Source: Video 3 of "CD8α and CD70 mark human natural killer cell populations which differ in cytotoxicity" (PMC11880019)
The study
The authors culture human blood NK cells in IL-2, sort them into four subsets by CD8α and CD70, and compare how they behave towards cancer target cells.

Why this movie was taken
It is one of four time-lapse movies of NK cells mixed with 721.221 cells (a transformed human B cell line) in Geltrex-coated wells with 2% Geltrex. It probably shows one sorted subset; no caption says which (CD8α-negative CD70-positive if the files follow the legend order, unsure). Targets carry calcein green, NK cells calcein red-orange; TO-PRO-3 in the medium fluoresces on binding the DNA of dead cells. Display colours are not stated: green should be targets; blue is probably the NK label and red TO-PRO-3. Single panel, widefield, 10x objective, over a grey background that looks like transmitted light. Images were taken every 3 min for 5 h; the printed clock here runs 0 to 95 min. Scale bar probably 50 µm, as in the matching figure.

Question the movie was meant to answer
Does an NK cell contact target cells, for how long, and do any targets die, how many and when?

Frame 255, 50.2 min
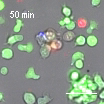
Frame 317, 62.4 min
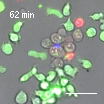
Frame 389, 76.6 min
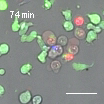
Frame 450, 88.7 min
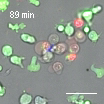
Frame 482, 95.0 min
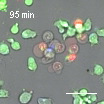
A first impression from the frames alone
DNA-free balloons of lysed targets slowly gain a uniform TO-PRO-3-channel tint. Seen: from about 53-59 min the smooth, nucleus-free balloons become evenly tinted in the probable TO-PRO-3 channel. By 68-95 min the two largest are clearly darker than background, while the nuclei beside them stain only modestly. The notes follow dye over nuclei but do not explain this. Established: TO-PRO-3 fluoresces on binding nucleic acid, so an empty sac should stay dark. Inference: the balloons may hold soluble nucleic acid (cytoplasmic RNA, or DNA fragments leaking from the nucleus). Their membrane would then retain macromolecules after passing calcein, so balloons would be semi-sealed compartments, not open holes. Alternatives are weak dye binding to protein, out-of-focus light from neighbours, or a transmitted-light shading effect.

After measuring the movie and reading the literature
Some killed cells' clear blisters fill with death dye
When natural killer cells burst tumour cells, five clear blisters measured on the corpses filled with the red dye meant to mark DNA in dead cells, so something that lights up the dye, perhaps RNA, seems to be inside them.

What lights up the dye, and whether the membrane holds it in, is untested: no enzyme digestion, raw channel or size probe exists for these files. What follows is mainly about what is seen.

When an NK cell lyses a 721.221 target, the corpse often becomes a pale ghost with a smooth blister beside its nucleus. Red marks dead cells (Figure 5B). Five late blisters could be followed, three here and two in Video 4, and 5 of 5 ended redder than medium, by 12 to 30 levels on the red index where random medium discs reach at most about 5. In the cleanest, green and blue do not rise, so this is added red, not shading. The red forms a plateau that stops at the blister edge, and blur from neighbours predicts at most 2.5 levels, although a halo of 7-13 beside one nucleus at 95 min shows some spread light.

A slow gain is less general than claimed. It is clear in 2 of 5, suggestive in 2, and absent in the large blister beside the NK cell. The right-hand blister was already red at first clear view and gained about half again. A constant isolated dead body shows this is not display gain.

Not every blister stains. Smooth ones at 33-44 min and a small one at 53-62 min stayed near neutral. Video 1 is ambiguous, and Video 2 shows no red ghosts, but its ghosts are still green and hence a weak control.

The simplest inference is that TO-PRO-3 binds RNA in swollen cytoplasm. Propidium iodide, used the same way, binds RNA as well as DNA. Leaked DNA and weak protein binding remain open, so 'DNA-free' is an assumption. A semi-sealed membrane is possible, since calcein is gone and red persists for about 40 min in one blister, but bound or gelled contents would look the same, and in pyroptotic corpses organelles stay while soluble proteins of all sizes leave.

The authors use red only to score death. Their stills of this movie end at 42 min, before the tint, and identify it as the CD8alpha-positive CD70-negative subset. The supplements show other experiments. Large blebs with dye entry are known in NK killing. What remains new is small: uneven filling of blisters by a death dye, counted in five blisters from two movies. RNase and graded dextrans would settle its meaning.

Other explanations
1) DNA or chromatin fragments from the nucleus: about 20%. For: nucleus and blister redden together. Against: plateau, and the nucleus does not dim. Not excluded; 'DNA-free' is not shown.
2) Weak dye binding to protein or membrane: about 17%. For: faint. Against: filled, not a rim. Protein binding not excluded.
3) Out-of-focus light from neighbours: about 4%. Blur predicts 0.03-2.5 against 10-29 and the drifting Video 4 ghost keeps a red blister; but a halo of 7-13 appears beside A's nucleus at 95 min, so it may add to late A values.
4) Transmitted-light shading: about 1%. Only red rises in the clean blisters.
5) Dye bleed-through: about 2%. NK cells in Video 4 read dB +117 to +126 with dR +15 to +24, so some red accompanies strong blue, but clean blisters have dB near 0.
6) Codec or display gain: about 1%. Constant dead body and medium null.

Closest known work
Nearest: PMC10611922 (opened). Pyroptotic macrophages lose calcein violet just before propidium iodide enters and keep organelles inside a preserved outline, while soluble proteins of all sizes escape. Same: small dyes cross, corpse envelope keeps contents. Differs: pyroptosis; speaks against a size filter for protein. Left as new: uneven death-dye filling of blisters on NK-killed B cells, 5 blisters in 2 movies.
PMC8323222 (opened): NK cells kill MCF7 by necrosis with large blebs and propidium iodide entry. Differs: no nucleic acid in the bleb in passages read.
PMC12401683 (opened): TO-PRO-3 for apoptotic bodies; NINJ1 controls their lysis. Differs: apoptosis, detached bodies.
PMC6482146 (opened): propidium iodide binds DNA and RNA; bacteria.
PMC4480731 (opened): nuclear bubbling after UV and cold shock, bubble before dye uptake.
PMC8008054 (opened): near-identical NK/721.221 assay; passages read do not mention blebs.
PMC1828617 (opened): NK serial killing; no match for the terms searched.

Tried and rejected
Shading, blur as sole cause, bleed-through and display gain. Slow gain as a general rule: clear in only 2 of 5. Treating the first ghost's blister as A from 6 to 95 min: identity is unsafe while the cluster rearranges at 44-53 min. Comparing subsets: one movie each, unknown scaling. Searches for a TO-PRO-3 or propidium iodide RNase test in dead cytoplasm gave nothing direct.

